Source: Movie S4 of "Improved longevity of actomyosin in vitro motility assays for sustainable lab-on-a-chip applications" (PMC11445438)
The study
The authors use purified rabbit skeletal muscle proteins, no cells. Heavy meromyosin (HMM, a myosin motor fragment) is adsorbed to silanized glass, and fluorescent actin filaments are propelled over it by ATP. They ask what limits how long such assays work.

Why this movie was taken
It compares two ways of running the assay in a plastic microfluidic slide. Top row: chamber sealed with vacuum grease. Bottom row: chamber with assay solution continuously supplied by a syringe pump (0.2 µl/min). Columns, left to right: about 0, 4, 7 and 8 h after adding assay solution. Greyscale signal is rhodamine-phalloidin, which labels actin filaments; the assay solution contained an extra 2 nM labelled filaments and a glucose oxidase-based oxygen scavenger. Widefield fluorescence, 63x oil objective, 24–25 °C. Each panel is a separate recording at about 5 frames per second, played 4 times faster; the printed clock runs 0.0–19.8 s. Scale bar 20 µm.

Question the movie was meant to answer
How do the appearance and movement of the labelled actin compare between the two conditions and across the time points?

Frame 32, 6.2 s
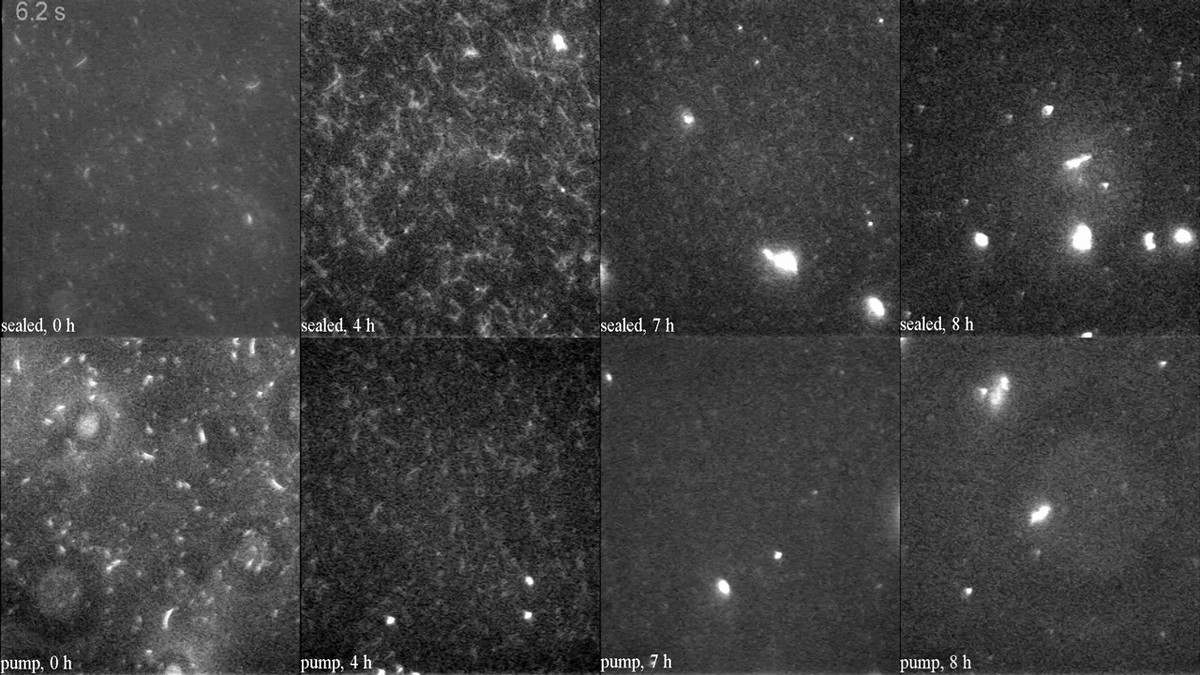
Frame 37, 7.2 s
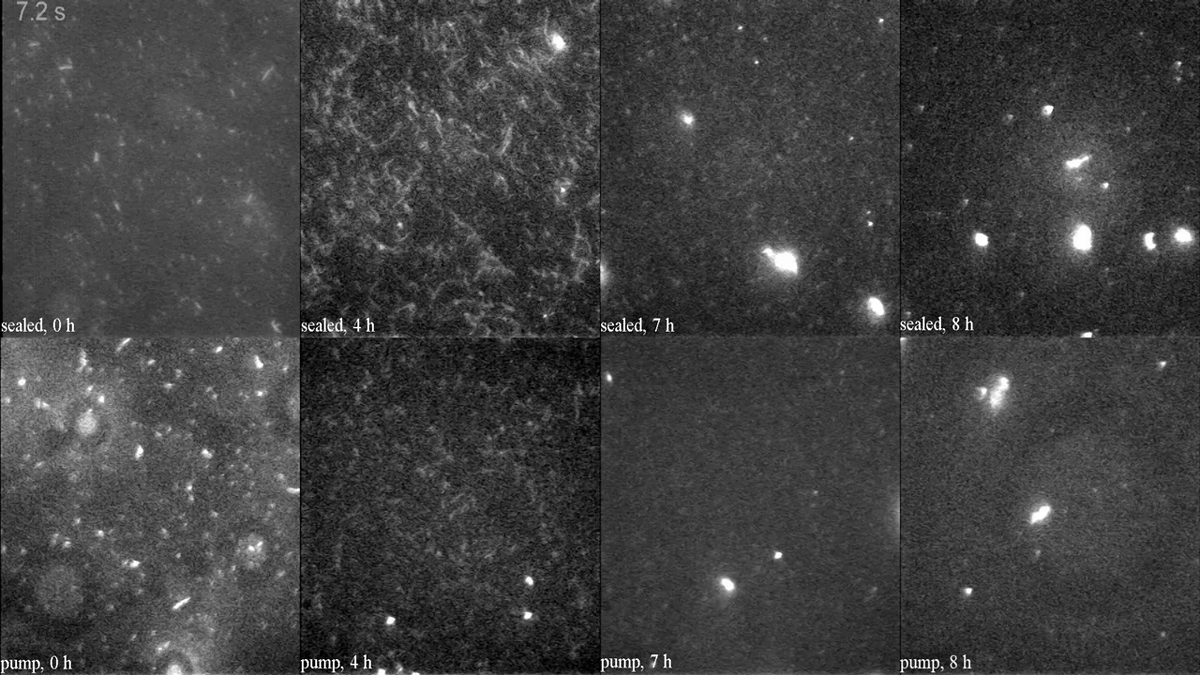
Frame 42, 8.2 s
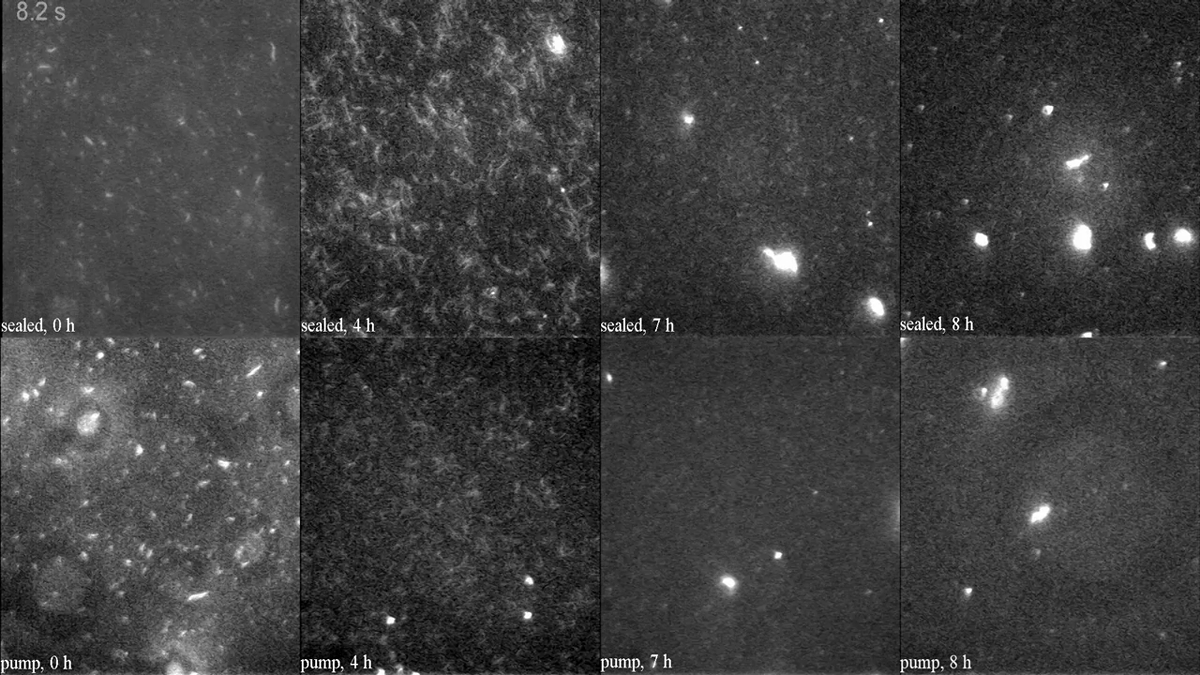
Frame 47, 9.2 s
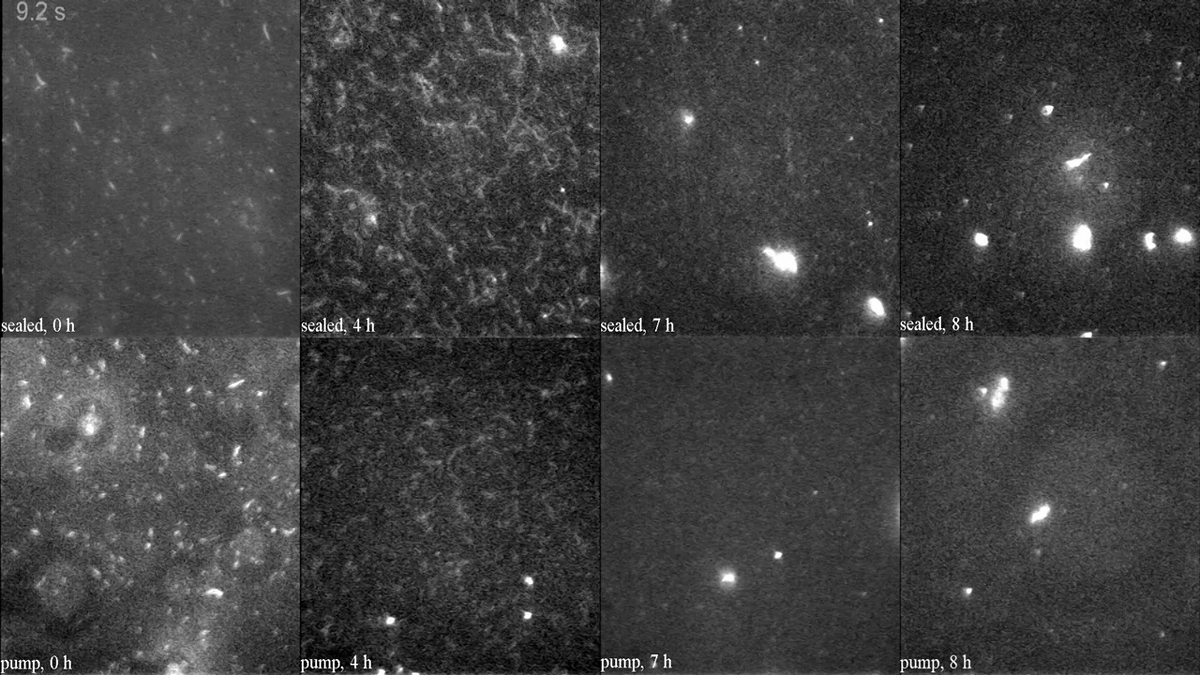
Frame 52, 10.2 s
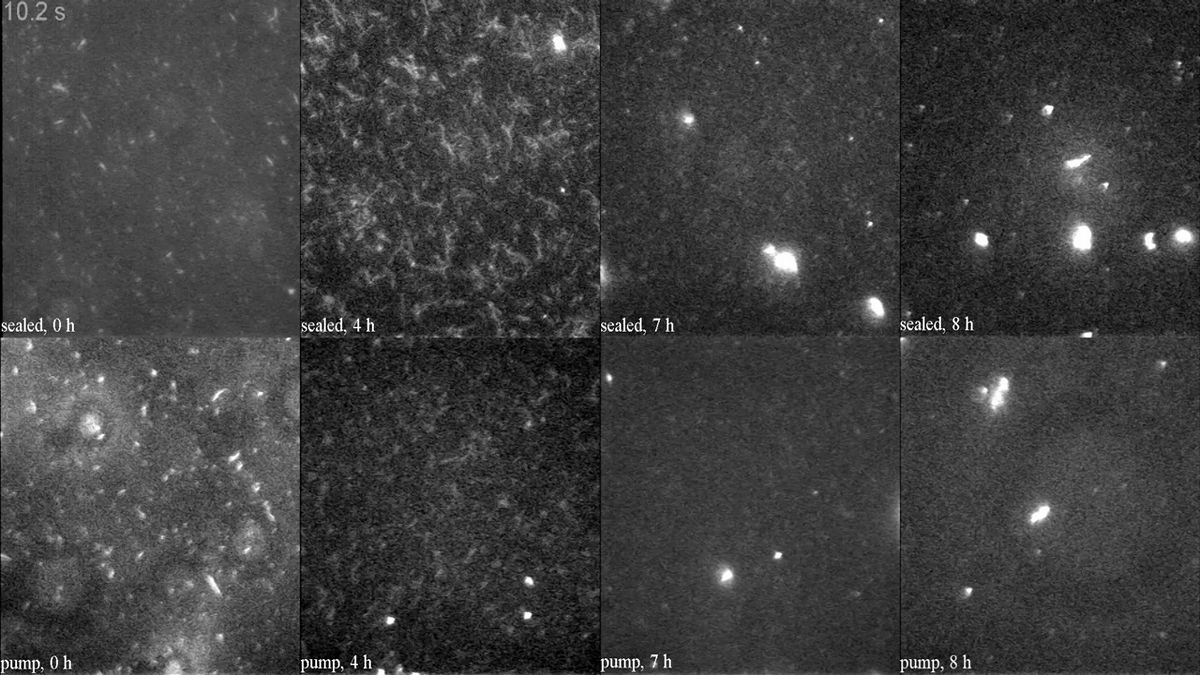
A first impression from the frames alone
An anchored actin clump suddenly starts one-way circling about a hidden pivot. Seen: the clump is still for about 6 s. It then travels counterclockwise about one and a half times round a loop roughly 3.5 µm across, at about 1.2 µm/s, and rotates in the same sense. Its neighbour stays fixed, so this is not stage drift. Inference: the clump partly let go but stayed tethered, and active HMM heads may push actin protruding from it. Steady flow should only swing a tethered body downstream, and Brownian motion should not keep one sense. If motors drive it, late clumps still expose polar actin to working heads, and the clump acts as a force reporter when single filaments are hardly visible. The sudden start also needs explaining: loss of one attachment, or capture of a free filament end by new heads. This is one object, so it is an anecdote.

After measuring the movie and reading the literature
A stuck actin clump starts circling one way
In a seven-hour-old motor-protein assay, one bright actin clump out of twelve larger ones left its resting place on the glass and circled about one and a half times in a single direction; myosin motors are the likeliest cause, but no test that would prove it was done.

What cannot be tested comes first: nothing in this file removes ATP, blocks myosin or stops the pump, and the event is one clump of the twelve larger ones at 7-8 h. Its cause is inferred.

What is seen is firm. In the pumped chamber at 7 h, a bright actin clump rests with 0.06 µm jitter, starts to creep at about frame 30, and is away by frame 36. It then goes round 1.48 turns of a 3.6 µm circle, counterclockwise on screen, at about 1.3 µm/s; 63 of 66 steps are forward and it never slips back by more than 4.5°. A bright spot 26.5 µm away stays fixed to about 0.05 µm. Two details go against the first description. The first loop does not return to the rest position, and the clump's long axis follows the orbit on only half the loop, so it probably tilts rather than turning like a clock hand.

Random motion does not explain this: its own scatter predicts 34-44° of wandering, not 534°, and the turning is nearly ballistic. Steady flow should push one way, yet the orbit shows almost no once-per-turn slowing (5% of the variation), and the calculated wall flow is 0.03-0.13 µm/s (channel size from general knowledge). Two facts keep flow from being dismissed outright: the three still 7 h clumps are all in the sealed chamber, and out-of-focus bodies in the 0 h pump panel drift at up to 0.55 µm/s.

Motors are the best fit, at about 75% for a pinned, motor-dragged clump. The paper plots about 4.9 µm/s and 80% motile filaments at 7 h and none at 8 h; a small object moves on a curved track at 2.3 µm/s in this panel; the drag is only tens of femtonewtons. None of eight larger clumps at 8 h circles, as expected without motility, but one in four at 7 h makes that comparison weak. No tether or arriving filament is visible.

The paper mentions large late aggregates, but I found no mention of one moving. Fig. 6 does not show it; Fig. S10 could not be opened. S1-S3 have no comparable clump.

The behaviour is of a known kind: on HMM, a quantum-dot-bearing actin filament pivoted counterclockwise for 30 turns (PMC3578877), and pinned filaments on motors rotate in simulations (PMC12056559). What is left is that the object is an aged clump, seen to change from stuck to circling. It is an anecdote and does not show that clumps can report motor force.

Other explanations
1. Brownian swing of a tethered clump, about 4%. For: a tether permits it. Against: detrended phase scatter at four lags gives D 0.013-0.022 rad²/s, predicting 34-44° rms over the run against 534°.
2. Pump flow, about 6%. For: the only larger 7 h clump under flow is the one that moves, and out-of-focus bodies in the 0 h pump panel drift at 0.2-0.55 µm/s (rough tracking, and 0.19 µm/s also in the sealed panel), faster than the wall flow I calculated. Against: 0.2 µl/min in a 3.8 x 0.4 mm channel (dimensions from general knowledge) gives 0.03-0.13 µm/s at 1-4 µm height. A steady stream pushes one way, so the orbit should slow on one side and speed on the other; a once-per-turn term explains only 5% of the variation in angular speed, with no reversal (minimum 0.26 rad/s). Flow may still have helped to loosen the clump.
3. Motor-driven carriage round a curved path with no pivot, about 10%. For: offset first loop, axis not rigid. Against: the second loop retraces the right side with the same outline.
4. Drift, focus or display artefact, about 1%. For: some focus change. Against: neighbour fixed.
5. Contaminating bacterium or similar, about 4%. For: one-way turning. Against: very slow, and nothing else suggests it; not excluded by a test.

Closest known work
PMC3578877 (opened, passages read), nearest and from related work on HMM: one actin filament carrying two quantum dots "executed nearly continuous counter-clockwise rotation for 164 s", 30 full turns, apparently about one dot; aggregates of dot-linked filaments also shown. Same: one-way pivoting of actin on HMM about a stuck point. Differs: a filament, not a micrometre-sized clump; no sudden start in the passages read. What is left as new is only the object (an aged clump) and its visible change from stuck to circling.
PMC12056559 (opened, passages read): simulated actin pinned at one end on motors rotates one way, beats or fluctuates; cites experiments on spiralling and swirling. Differs: single simulated filament.
PMC12867714 (opened, passages read): rings of actin turning clockwise on chiral myosin XI, while skeletal myosin II gives nearly straight paths. Differs in motor and structure.

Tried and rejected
- Duplicate or looped frames (frames 38 and 84 look alike): adjacent frames always differ, and brightness and haloes differ between loops.
- Drift: rejected by the neighbour.
- Rigid in-plane rotation of the body by 1.5 turns: not supported.
- Repeats in S4: the sealed 4 h clump's axis swing looks like moving filaments at its rim; the pump 8 h change near frame 90 looks like focus change.
- A filament arriving before the start: none seen in frames 23-38, but single filaments are barely visible there, so this is not evidence of absence.
- Stuck spots in S1-S3: excursions 0.81 µm or less; a few have net angles up to -1928° at radii of 0.3-0.35 µm, near the tracking noise, and I do not interpret them. The same measure gives 528° at 1.76 µm for the clump.
- Opening Fig. S10: not possible.

